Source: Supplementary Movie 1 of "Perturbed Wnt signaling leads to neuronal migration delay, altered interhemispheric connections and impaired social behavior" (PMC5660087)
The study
The authors label future layer 2/3 neurons of the rat somatosensory cortex by in utero electroporation at embryonic day 18, and test what canonical Wnt signalling does while these neurons migrate along radial glia.

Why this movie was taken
To follow Wnt signalling in single living neurons. Cells carry TOPdGFP, a destabilised GFP reporter of canonical Wnt activity, and RFP from a constitutive promoter; no Wnt manipulation is described for these cells. Confocal time-lapse of the cortical plate at postnatal day 0, in 300 µm acute coronal slices; the methods give one image per 10 min. Colour shows the TOPdGFP/RFP intensity ratio, from red (high) to violet (low). A white arrowhead marks the followed cell; the graph at right plots its ratio over time, with an arrowhead at the current time. Two examples are described, from the lower and upper cortical plate; they appear to be shown one after the other, each with its own clock (hr:min) and graph scale. Scale bar 20 µm.

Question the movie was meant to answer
What happens, if anything, to the Wnt reporter ratio in individual neurons over the time they are filmed?

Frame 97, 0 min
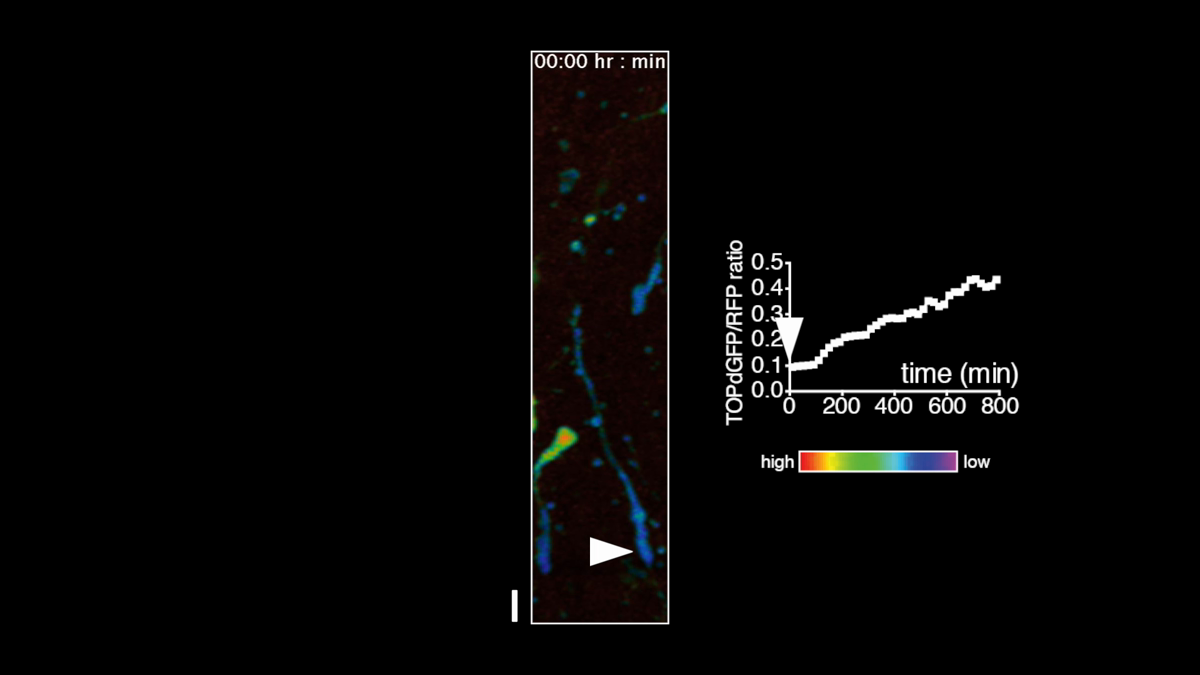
These are young excitatory neurons, born near the ventricle and destined for layer 2/3, that climb radial glial fibres through the cortical plate. Such a neuron normally extends a leading process toward the pia, then pulls its nucleus and soma up behind it in steps. Canonical Wnt signalling stabilises β-catenin, which enters the nucleus and drives transcription with TCF/LEF factors. TOPdGFP reports that transcription, and because its GFP is short-lived, the signal can fall as well as rise, though it lags the pathway by the time needed to make and degrade protein. Dividing by RFP corrects for cell thickness, focus and, roughly, plasmid dose.

The followed neuron starts with low Wnt output: its soma and process sit near the low end of the scale, and its plotted ratio is about 0.1. Its slim soma and single, slightly beaded process, reaching roughly 160 µm, presumably pialward, fit a bipolar cell in radial migration, although one frame cannot show movement. Two other elongated cells are similarly low, while a nearby neuron with a rounder soma has a much higher ratio. Wnt activity therefore differs between neighbours sharing this tissue, perhaps because they are at different stages. The test is whether one cell changes its own level over time; the graph, already drawn in full, indicates a rise still to come.

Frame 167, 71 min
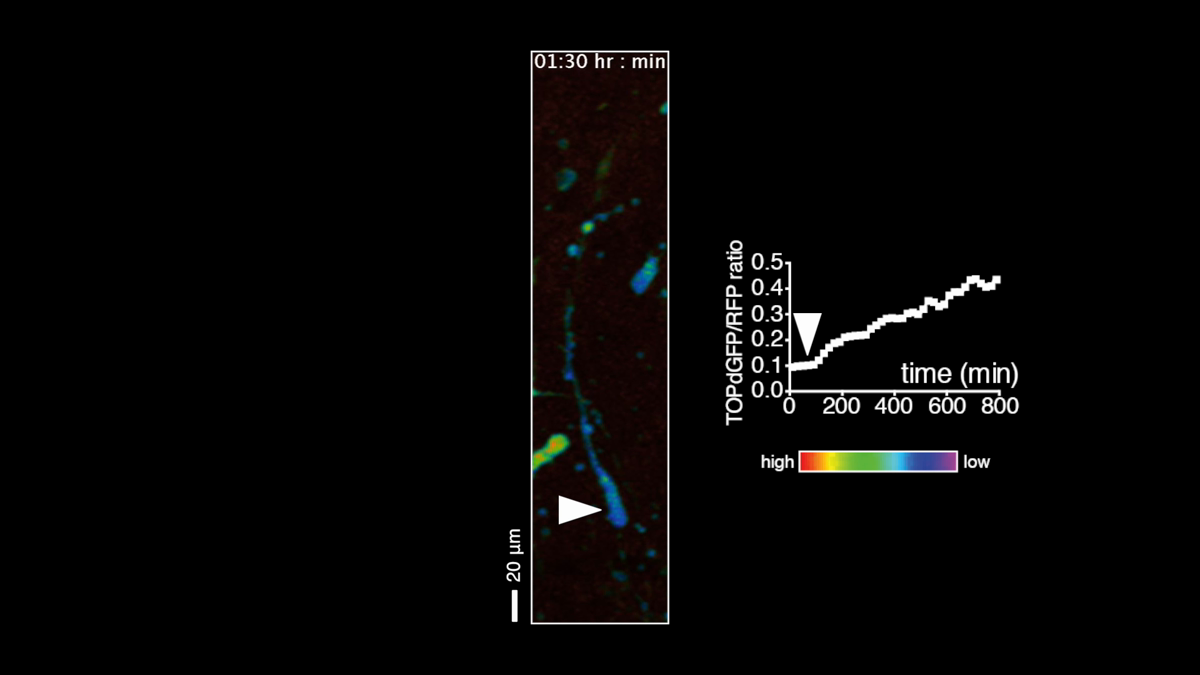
The followed neuron is migrating radially: by 90 min on the movie's clock its soma has advanced about 25-30 µm along its own process, measured against nearby landmarks. The soma closes in on a small bead lying on the process that itself barely shifts, and the process stays long, so the cell body is travelling through an established leading process rather than the whole cell drifting. Roughly 20 µm of this came in the first 40 min and less than 10 µm in the next 50, which fits the saltatory, glia-guided locomotion known for these neurons (PMC5532600). In other migrating neurons, microtubule motors and actomyosin drive such steps; they are not visible here.

Wnt output stays near 0.1 throughout, so this neuron does not need high TCF/LEF-driven transcription to move. The low-ratio neuron nearer the pia also advances, while the high-ratio neighbour hardly moves. That hints that high Wnt output goes with slower movement, but three cells cannot establish it.

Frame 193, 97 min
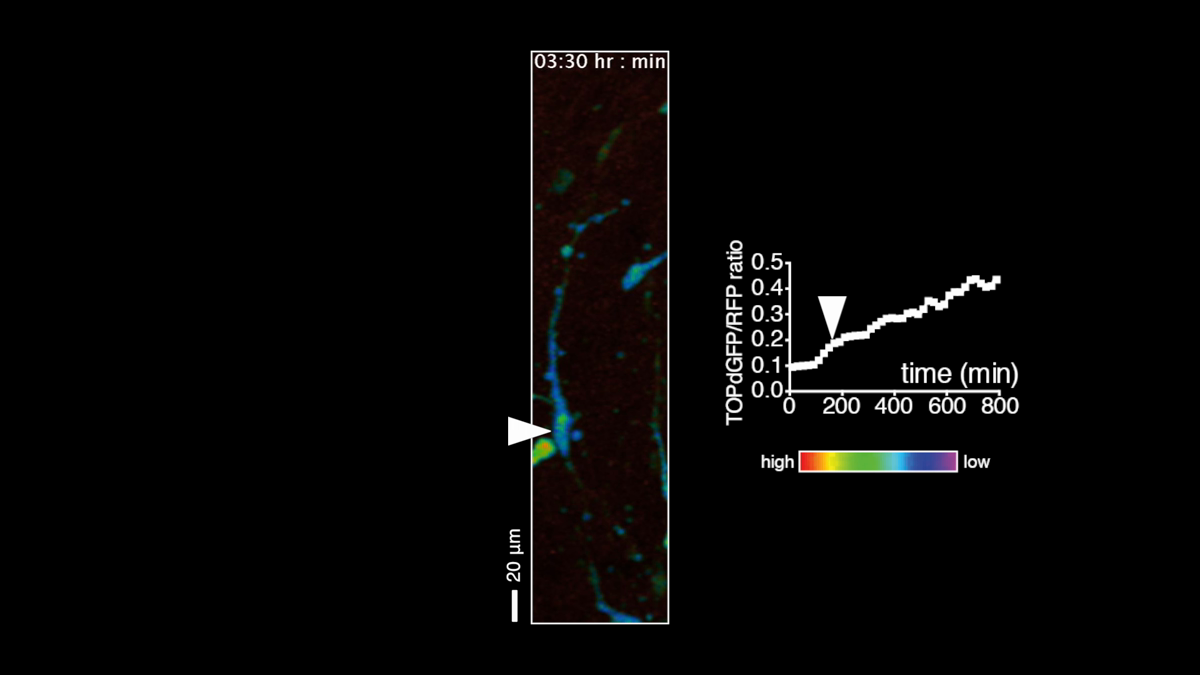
The followed neuron's Wnt output is now rising while it is still migrating. Its plotted TOPdGFP/RFP ratio leaves the flat 0.1 baseline just after 100 min and doubles to about 0.2, and by 3:30 on the clock its soma has a visibly higher-ratio patch. Canonical signalling was probably engaged somewhat earlier, since GFP must be transcribed, translated and matured; whether a Wnt ligand in the tissue or an internal programme triggered it cannot be seen.

Meanwhile the soma travels about 45 µm pialward in two hours. Its rear narrows from about 2:10, drawing out into a thin trailing process, and the cell body slows only in the last 20 min. The leading process persists, so early Wnt activation does not stop migration. The soma now lies close to the high-ratio neighbour, but the rise began before it arrived, so signal overlap is an unlikely cause. The bead that had lain on the process now sits beside the soma without having moved, so it is probably a fragment outside the cell.

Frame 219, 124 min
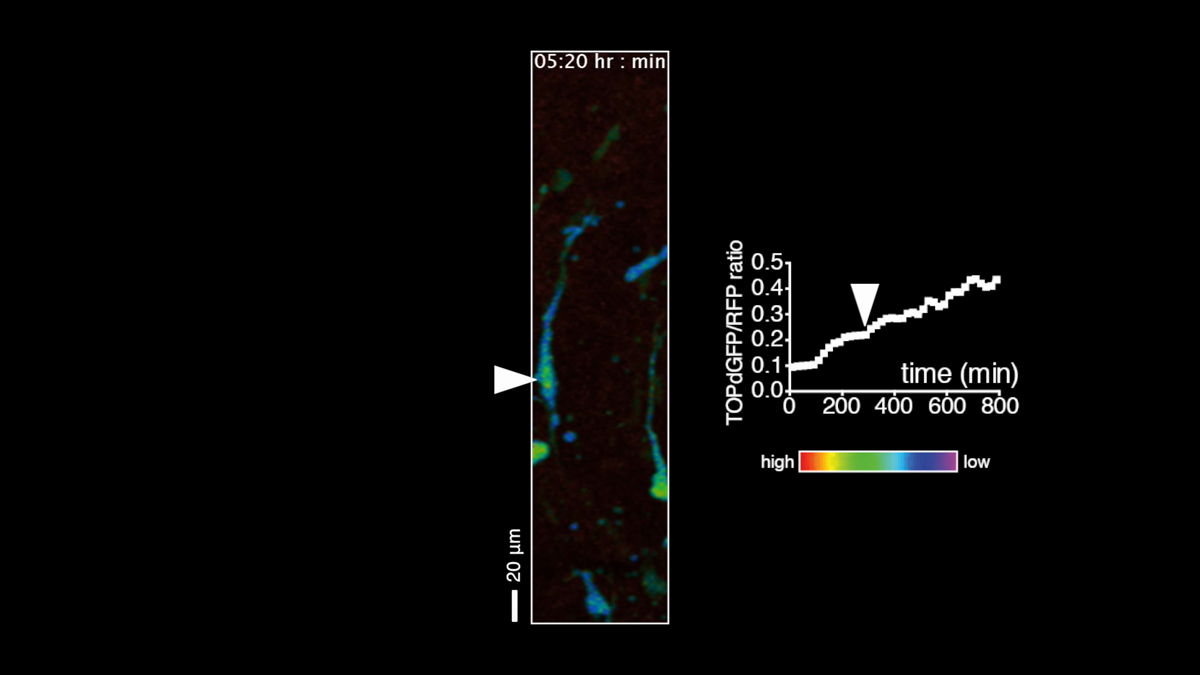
The followed neuron completes another migratory step, and its Wnt output, level until then, starts to climb again as the step ends. The soma creeps only about 7 µm from 3:30 to 4:20, then moves about 15 µm between 4:40 and 5:00 and slows again, about 30 µm overall. Its branched leading tip hardly advances, so the leading process shortens as the soma moves into it, and only a thin, fading trailing process with a small bead remains.

By the clock, the plotted ratio holds near 0.21 until about 4:50 and then rises to about 0.25 by 5:20, although the graph marker runs 35-50 min behind. Because this GFP is short-lived, the held level probably means continuing TCF/LEF transcription. The reporter's lag means that the upturn must have been set in motion before the burst, so their coincidence does not show that one causes the other. The rise continues as the soma leaves the high-ratio neighbour, strengthening the case against signal overlap.

Another high-ratio neuron, with a long leading process, comes into view at the field's edge. Its shape suits a migrating cell, but its soma has not visibly advanced.

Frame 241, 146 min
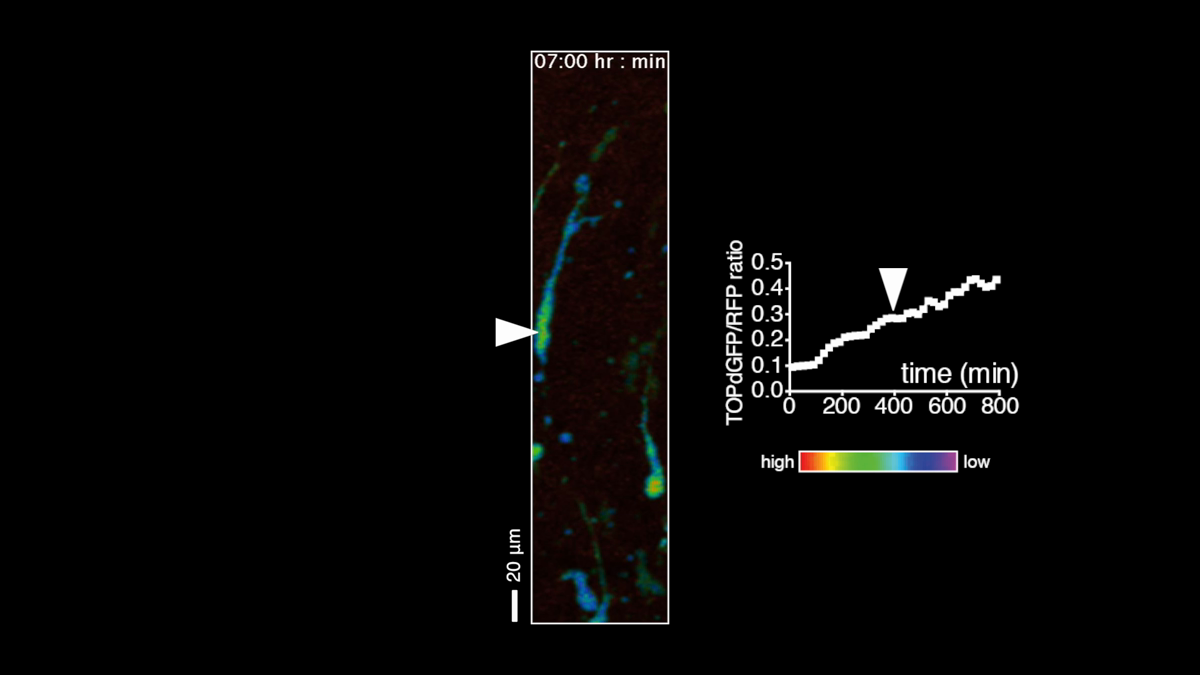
The followed neuron now renews its leading process while its Wnt output completes another climb. Its main tip stays near the old fork until about 6:00. One arm then grows more than 25 µm pialward by 6:40, pulls back about 20 µm within ten minutes, and re-extends by 7:00 to end in a swelling, possibly a growth cone, about 25 µm beyond the fork. The other arm persists as a short side branch, and a small sprout just ahead of the soma appears at 5:30 and is gone by about 6:20. The tip is thus probing rather than elongating steadily, and its net growth keeps the process near 100 µm.

The soma centre advances about 30-35 µm, but its rear nearly holds from 5:50 to 6:40, stretching the cell body, then pulls up by 7:00 and leaves a small fragment. Rear contraction, probably actomyosin-driven, would fit.

By the clock, the ratio rises from 0.25 to about 0.28 by 6:10, then flattens. Wnt activation thus appears stepwise, and is still compatible with soma movement and process growth.

The high-ratio neuron with the long process has barely advanced, so high Wnt output could still go with slower movement.

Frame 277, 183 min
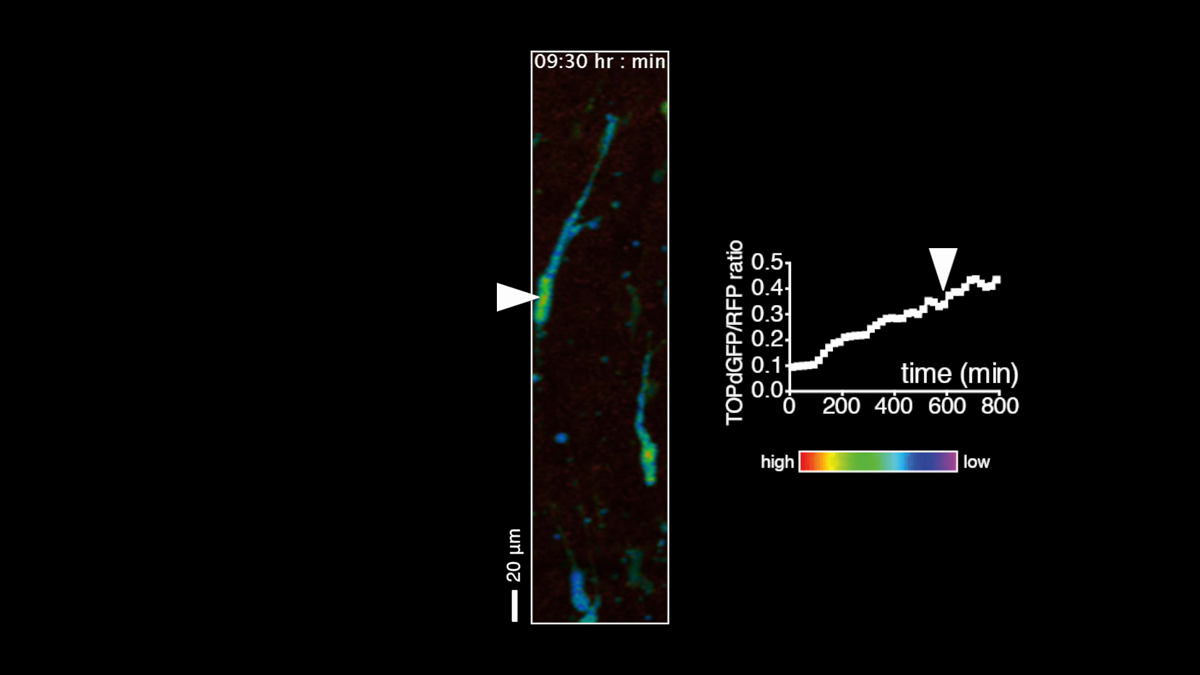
The followed neuron first draws its leading tip back, then drives it far ahead of a nearly stationary soma, while its Wnt output keeps rising unevenly. After a short move of about 10 µm by 7:20, the soma centre creeps only about 10 µm more by 9:30. The rear lags until about 8:40, then pulls up about 15 µm, again fitting delayed rear contraction. The leading tip retracts about 20 µm between 7:10 and 8:20, then turns round and reaches about 45 µm farther pialward from 8:40 to 9:30. Some of this apparent growth may be overlap with another thin process already on that path. The side branch holds its position, so the main shaft remains anchored while the tip explores.

The ratio climbs from 0.28 to about 0.35 and dips slightly to 0.34. Soma movement has slowed as Wnt output rose, but a pause between steps is equally possible.

The high-ratio neuron at the field's edge now pushes its soma into its process: its front fills forward first and its rear follows after about 8:40, an advance of about 15 µm. High Wnt output therefore does not prevent somal movement.

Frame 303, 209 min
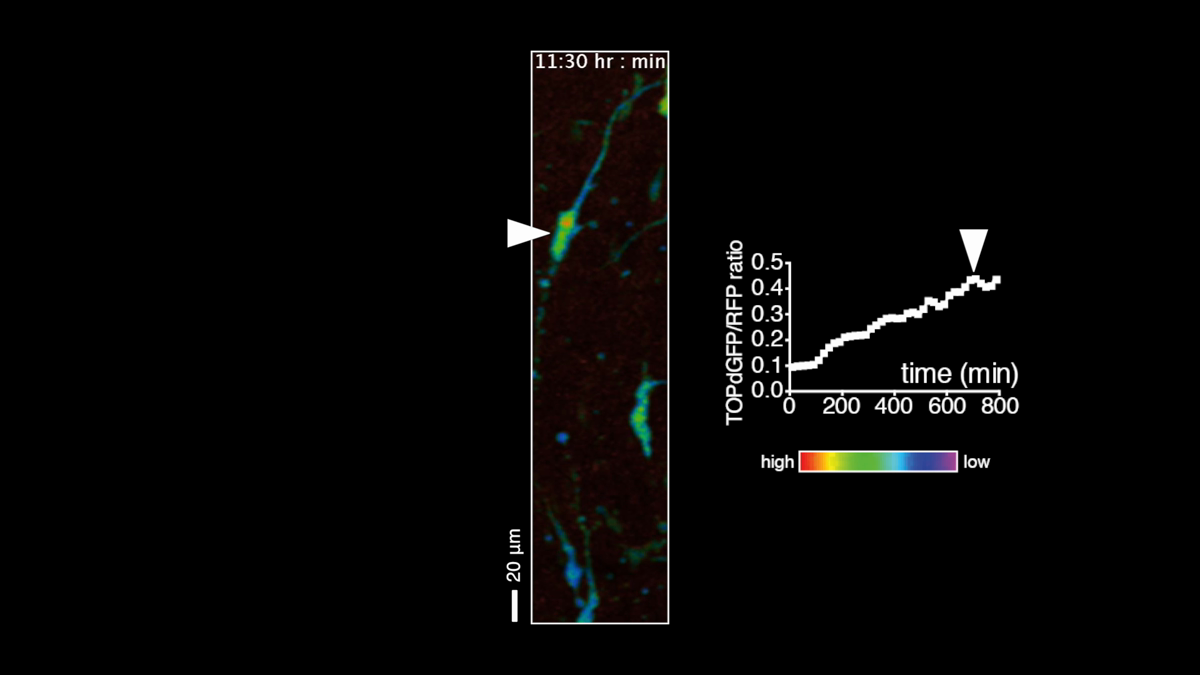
The followed neuron has resumed translocation while its Wnt output reaches its highest level so far, so the earlier slowing was probably a pause between steps rather than a brake imposed by signalling. Its soma travels about 40-45 µm by 11:30, with a near-stall around 10:10-10:30, and arrives at the old branch point. Cytoplasm seems to move ahead first: the proximal leading process thickens up to the fork by 10:30-10:40, then the rear draws in and the cell body becomes compact, leaving a thin, beaded trail. Delayed rear contraction would explain this.

The ratio climbs from 0.34 to about 0.43. A high-ratio spot appears at the fork before the main soma arrives, but since TOPdGFP reports transcription, it need not mark local signalling. The leading process now seems to bend toward the field's edge, though it may overlap another process.

The other high-ratio neuron's soma also advances, roughly 25 µm, mostly after 10:40, as its highest-ratio patch fades. Both cells show that elevated Wnt output is compatible with movement.

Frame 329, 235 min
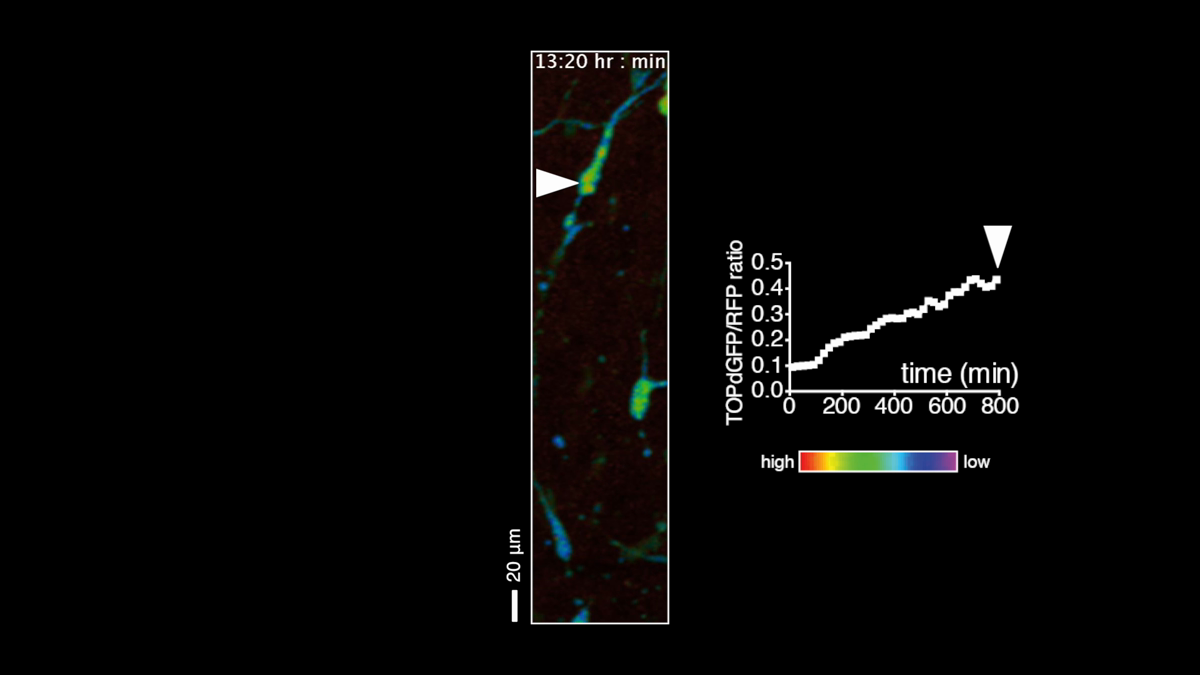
The followed neuron completes another two-phase step while its Wnt output levels off near its maximum. From 11:40 to 12:30 the proximal leading process swells ahead of the soma while the rear stays near the old branch point. By 12:50 the main cell body has moved about 20 µm into this dilation, and it then nearly stops, making about 35 µm overall. The side branch stays put and is now behind the soma, attached to a thinning trailing process. By 13:20 a raised ratio extends into the process ahead again, possibly preparing the next step.

The plotted ratio dips from about 0.43 to 0.40 and recovers, ending the trace roughly fourfold above its start. A rough balance between GFP synthesis and degradation could explain the plateau, though it is short. Wnt activity therefore rises within one cell without stopping migration.

The other high-ratio neuron pulls in its rear by about 20 µm, mostly by 12:10, and becomes compact while its front holds. Low-ratio cells keep migrating too, so Wnt level alone does not determine movement.

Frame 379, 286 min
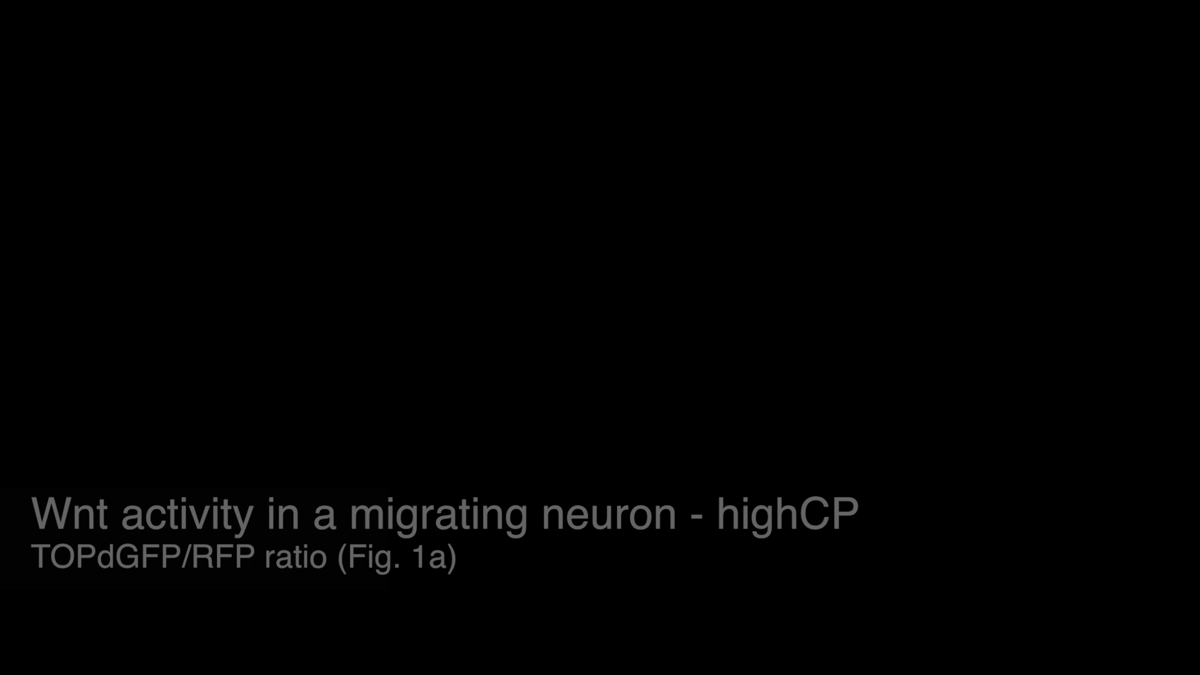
The first neuron's record ends here: its soma, process and reporter ratio stay exactly as they were at 13:20, because the recording is held on its last frame. That is not evidence that the cell stopped or that its Wnt output settled, so whether the plateau near 0.43 would last, or the raised ratio ahead of the soma preceded another step, remains unknown.

The movie now turns to a neuron in the upper cortical plate, nearer the end of the radial route. In the first neuron, Wnt output rose as the cell both moved pialward and aged, so this trace alone cannot separate a signal met at a given depth from an internal programme. The second example is a different cell, so it can suggest, but not settle, whether Wnt output is held, raised further or lost near the destination. Its graph has its own scale, so its direction of change will be safer to compare than its absolute level.

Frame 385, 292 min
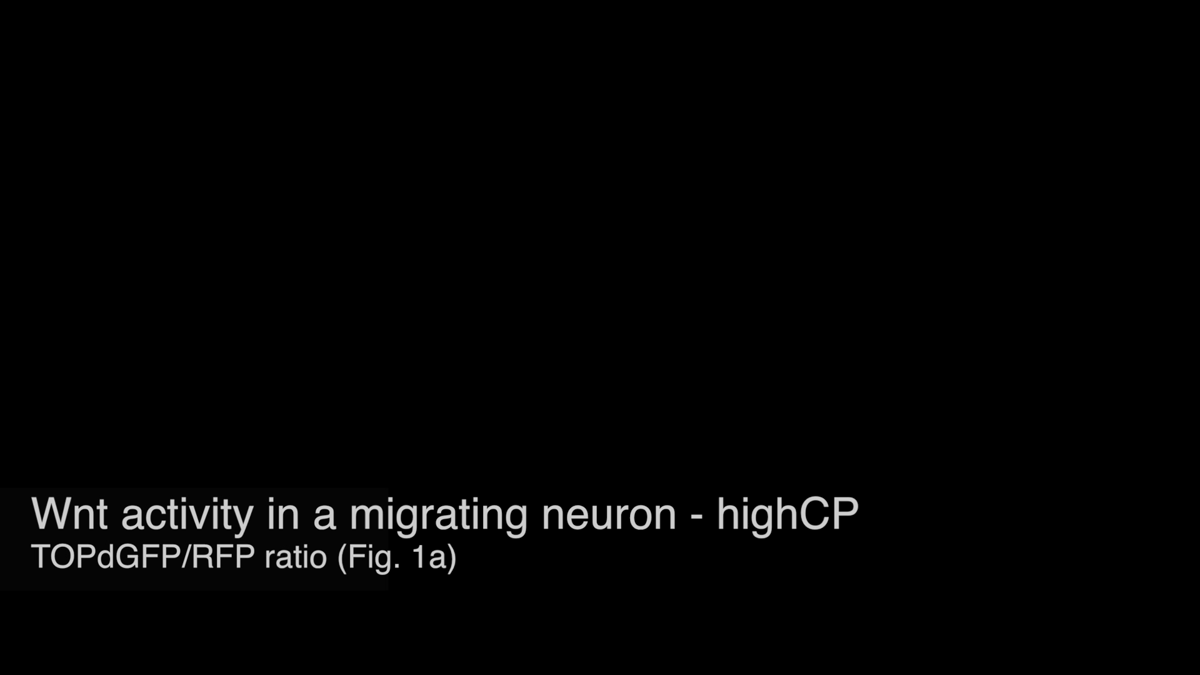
No neuron is in view during this interval, only the title for the upper cortical plate example, so neither Wnt output nor movement can be read and the elapsed minutes are not biological time. The title does call the next cell a migrating neuron, so its Wnt level should be read against continuing movement, not assumed arrest.

If its TOPdGFP/RFP ratio falls, TCF/LEF transcription has probably dropped enough for degradation of the short-lived GFP to outpace synthesis. That would point to a transient Wnt response during radial migration. A steady or rising ratio would instead suggest that Wnt output can be maintained or raised in the upper plate.

